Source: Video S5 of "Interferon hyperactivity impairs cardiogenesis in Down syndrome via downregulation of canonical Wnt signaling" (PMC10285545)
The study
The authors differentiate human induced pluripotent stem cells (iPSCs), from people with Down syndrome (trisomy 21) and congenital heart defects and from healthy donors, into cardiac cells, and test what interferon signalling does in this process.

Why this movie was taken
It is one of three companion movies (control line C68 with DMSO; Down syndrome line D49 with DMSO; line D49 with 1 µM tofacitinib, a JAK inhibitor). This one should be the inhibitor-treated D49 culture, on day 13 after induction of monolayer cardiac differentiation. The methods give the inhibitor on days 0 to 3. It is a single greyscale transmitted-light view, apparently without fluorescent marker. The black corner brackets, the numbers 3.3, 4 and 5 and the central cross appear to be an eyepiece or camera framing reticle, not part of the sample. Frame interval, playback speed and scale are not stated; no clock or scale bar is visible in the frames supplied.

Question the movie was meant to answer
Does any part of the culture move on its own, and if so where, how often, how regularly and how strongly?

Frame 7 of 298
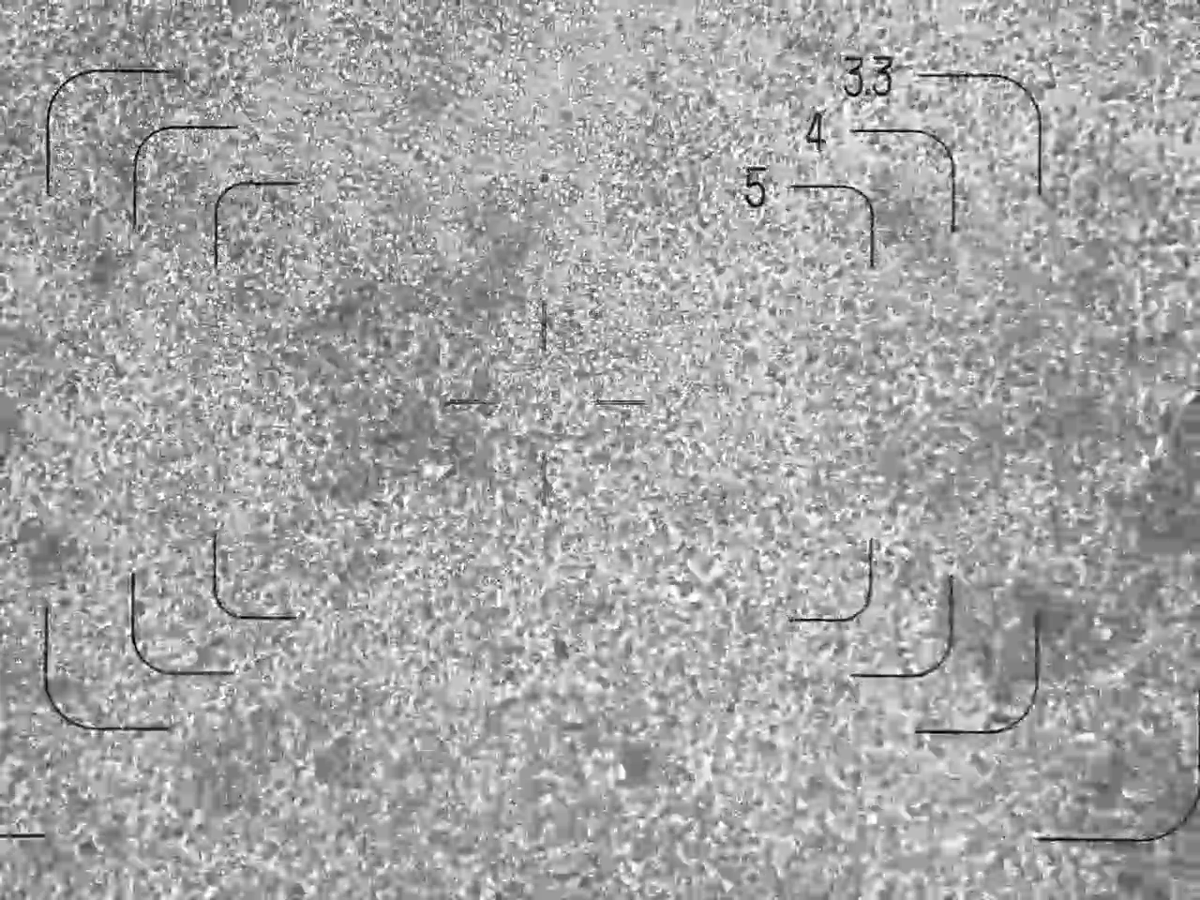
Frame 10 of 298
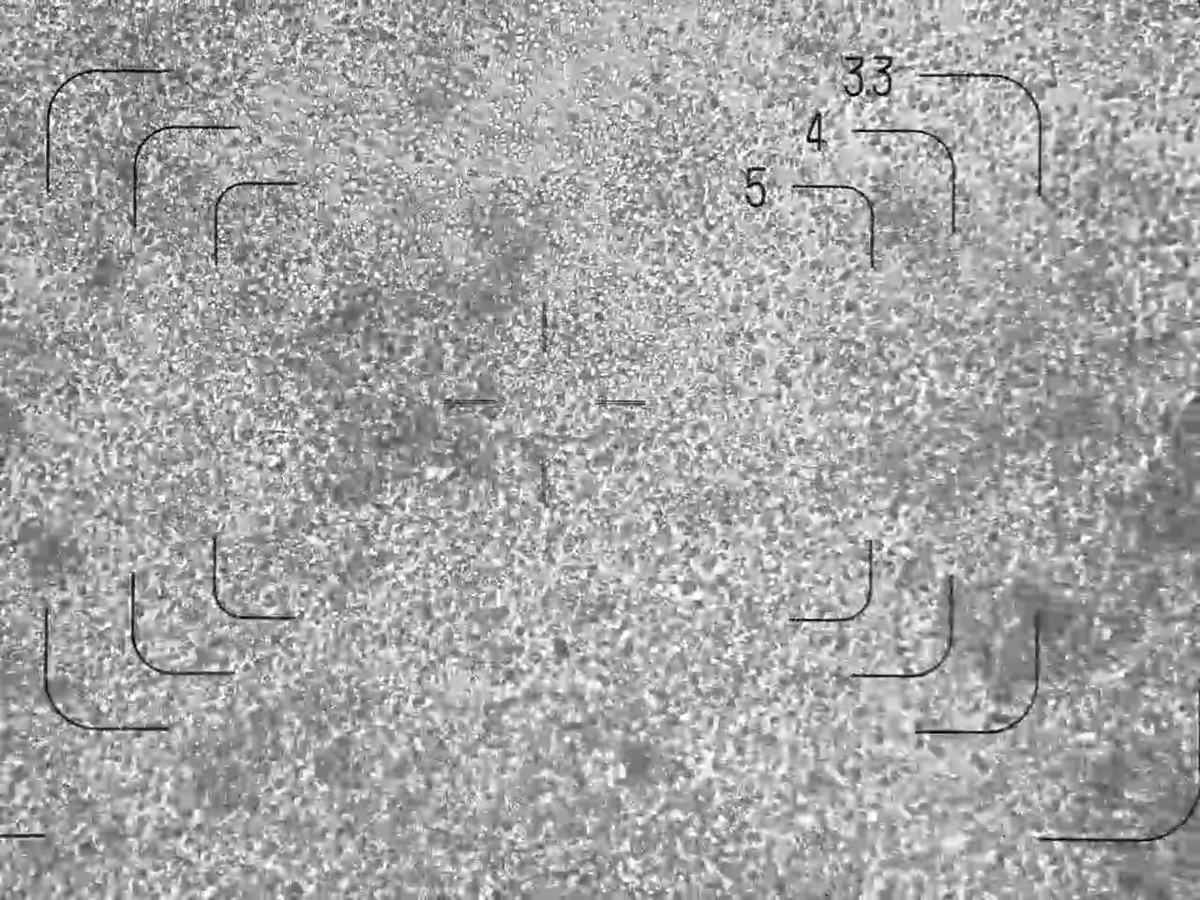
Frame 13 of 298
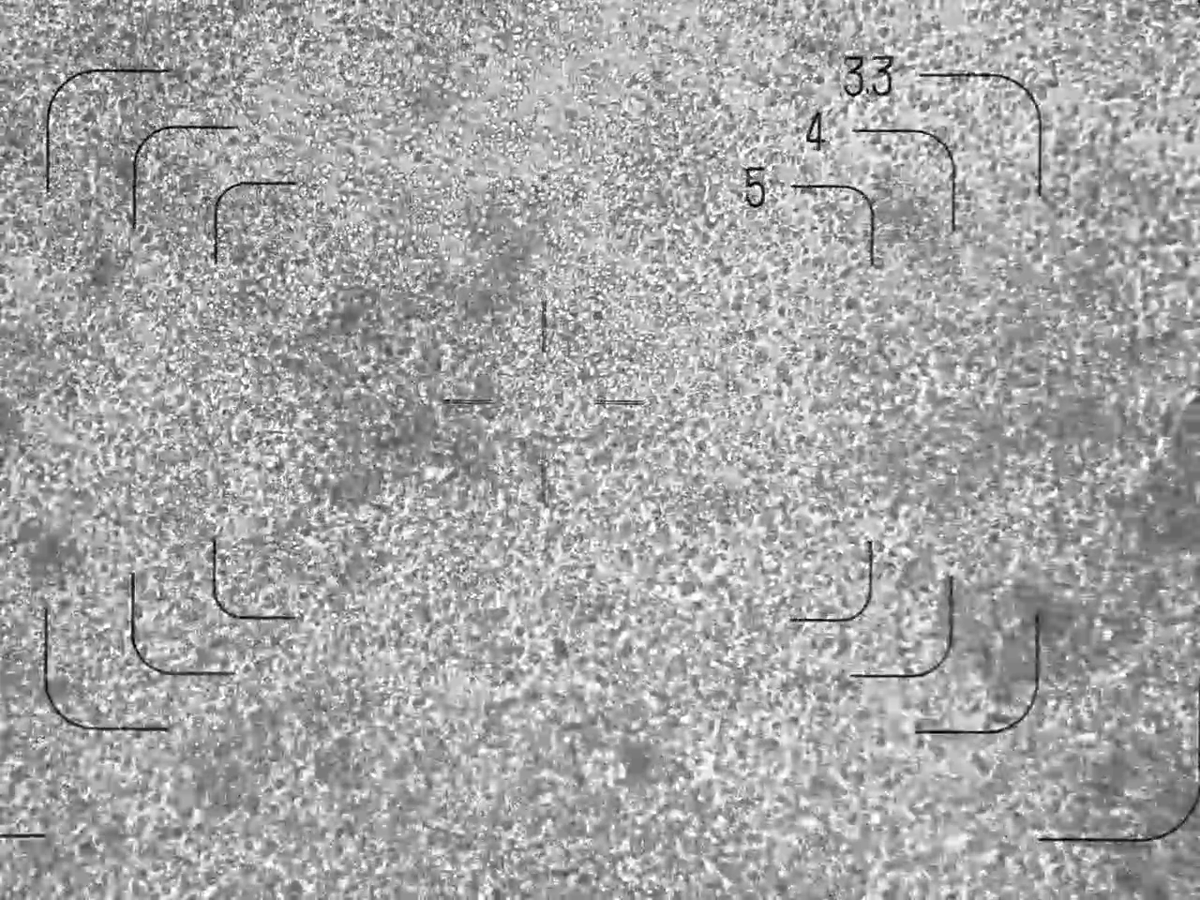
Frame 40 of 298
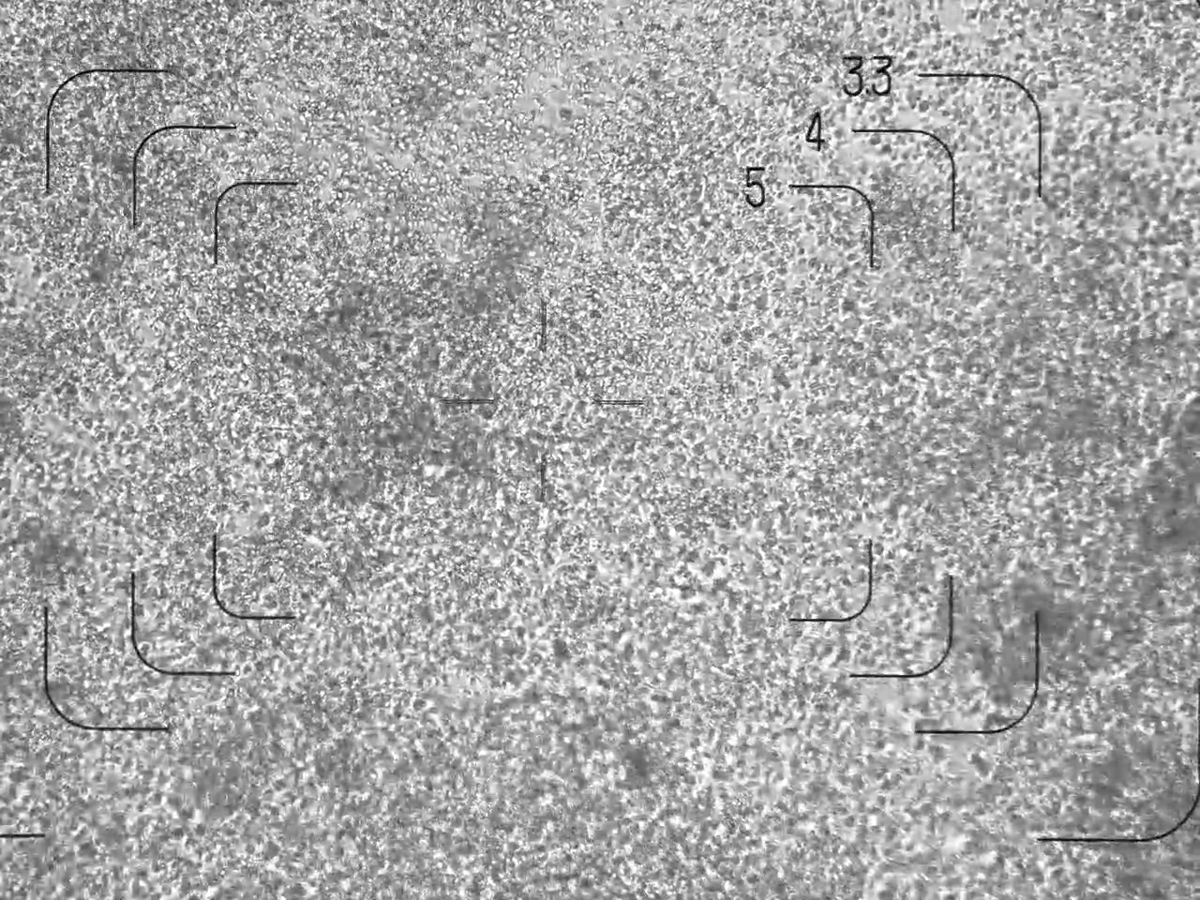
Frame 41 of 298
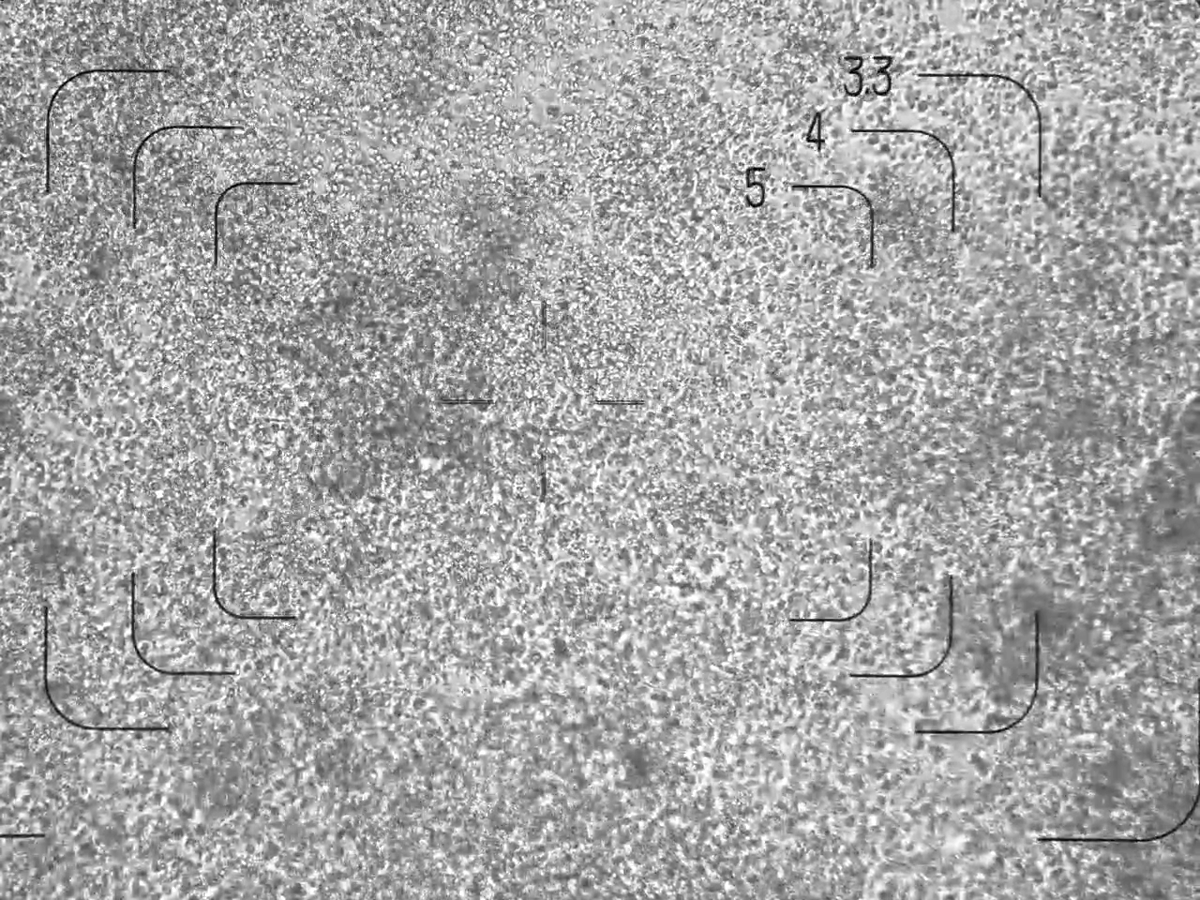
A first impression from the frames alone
Lower patch follows a three-beat cycle in the order strong, medium, weak, while the main patch beats equally every time. The displacement record in the notes shows strong lower-margin pulls before the main beats near 41, 77, 113, 149 and 185. Medium pulls follow one beat later, weak ones two beats later, and the first pull near frame 5 fits the strong series. Two-beat alternation is familiar in cardiac muscle, but a stable three-beat pattern confined to one patch of a sheet is much less so. The order also argues against the simplest explanation in the notes. If a strong release emptied slowly refilling calcium stores, the next beat should be weakest and the one after it intermediate. Strength instead falls over two beats and then returns at once. That fits better with a progressive, Wenckebach-like fading of conduction into the patch, with a changing number of recruited cells, or with a slow local oscillator captured 1:3 while the smaller pulls are partly passive. The cause is inference, because neither voltage nor calcium is visible.

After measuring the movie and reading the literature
Heart-cell patch beats once per three main beats
In one lab-grown sheet of human heart muscle cells, a corner mostly followed two of every three main beats, with a lag that grew before a beat was skipped, and a neighbouring patch then mostly followed only one of those two, a pattern that resembles stepwise heart block.

This concerns one field in one movie, and electrical block is inferred from motion; nothing here measures voltage or calcium.

The first reader saw a real rhythm but read it as graded contraction. Tracking confirms that the lower patch is pulled upward by 9.3, 3.7 and 3.0 pixels on successive main beats, while the main sheet's excursion has no three-beat rhythm. Local strain shows that the bottom zone itself shortens only about once per three main beats, some seven frames after a main beat, and is otherwise still: 0.77-1.37 in 8 windows, at most 0.10 in 15, and 0.20 in one where a weak event starts early. The strong pull is recoil from that contraction plus a tug from the main sheet; the other two are the tug alone.

The clue is the bottom-right corner, which usually beats twice per three main beats. Its lag is about 5.9 frames (n=7), then 6.9 (n=7), then the beat is missed; the one run of three reached 8.4 before the miss. Of 22 main beats scored, 16 are followed and 6 are not. With at most 5.1 frames of corner recovery, 6 of 7 are missed; with more, 15 of 15 are followed. A lag that lengthens and then drops a beat is the Wenckebach pattern (established). The lower patch follows the corner in 7 of 7 cases with at least 15.3 frames of its own recovery and in 0 of 7 with at most 12.0. Two steps, 3:2 then 2:1, give 3:1. Thus Wenckebach-type behaviour is plausible, but upstream and in timing, not as fading strength inside the patch.

Several results cut against this. One corner beat (221.7) follows a main beat by only 2.0 frames, where 6 is expected. Recovery of 5.02 frames conducted while 5.04 and 5.10 did not. The lag-recovery correlation is partly built in by arithmetic. One lower-patch event (222.5) is weak and disappears under a strict threshold or in one of four regions, making the rule 6 of 7. No moving link to the corner is visible. A separate pacemaker in the corner, locked to the main sheet, therefore remains a serious rival.

Around frame 207 the bridge shortens with the main beat instead of two frames later, and that beat is small. A returning wave would explain this, but it is a single event.

Five other movies show one rhythm per field; all beat more slowly, so drug and genotype are untested. In the passages, figures and supplements examined, the paper shows single traces, cluster frequencies and first-beating days, not regional block. The nearest paper opened is on rat monolayers. Pacing at slower rates with voltage imaging would decide: conduction block should vanish, a separate pacemaker should not.

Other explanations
1. A separate pacemaker in the corner or off-frame, locked 2:3 by the main sheet, with LP following. FOR: early beat at 221.69; no visible link to the main sheet; iPSC-derived muscle is automatic (established). AGAINST: growing lag then drop, 6 then 7 frames, over seven groups; delay curve flat at long recovery. About 30%; only pacing or voltage imaging would separate it.
2. LP itself a slow oscillator captured 1:3. FOR: five steady LP events about 36 frames apart (35.5 to 178.6). AGAINST: intervals then go 27.7, 16.2, 17.2 and 35.2, each just after a corner beat. About 5%.
3. Fading conduction or recruitment inside LP over three beats (first reader's favoured form). AGAINST: no shortening on the medium or weak beats (≤0.10). About 2%; the small 0.7 px medium-weak difference is probably residual relaxation (not tested).
4. Calcium-store refilling. AGAINST: response is absent, not reduced, in skipped beats. About 2%.
5. Tracking or compression artefact. AGAINST: two methods, four regions and raw kymographs agree. About 1%.
6. Re-entry around main-corner-LP-bridge as the regular driver. AGAINST: main clock undisturbed in regular cycles; possible only at frames 206-222.

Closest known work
Nearest opened, PMC4452796 (passages): rat heart-cell monolayers with localised ectopic origins and re-entry by calcium mapping. Same: spatially complex spontaneous rhythm with a slow region. Left as new: human iPSC sheet, beat counts 3:2:1 in adjoining zones in plain transmitted light, lag growing before each skip.
PMC9299844 (passages): human iPSC monolayers on rigid plastic, neighbours stretch each other within one beat. Same: passive motion misleads. Differs: no different beat counts in what I read.
PMC10915086 (passages): ES-derived pacemaker cells on electrode arrays; block only as clinical background.
Not opened, search text only: PMC4722014, clinical multilevel block with Wenckebach, closest in pattern; PMC6393571, alternating Wenckebach in a patient; PMC11604727, Luciani 1873 frog-heart group beating.
Wenckebach rhythms in cultured heart cells are long described as I remember it; my searches did not retrieve such a paper, so this is a lead, not a test.

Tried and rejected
Graded LP contraction: rejected by local strain. Fixed 36-frame LP oscillator: rejected by intervals of 16-17 frames. Main beat driving LP through the bridge in regular cycles: LP fires about 7 frames later, just after the corner. Visible slow route to the corner: looked for, not found. Delay-recovery correlation as proof: dropped, because partly built in. Earlier reading that bridge shortening clearly preceded the main beat at 207: corrected; it coincides with it at 207.5. Frame rate and real beat rate: not found. Drug or genotype effect: one field per condition, not claimed.

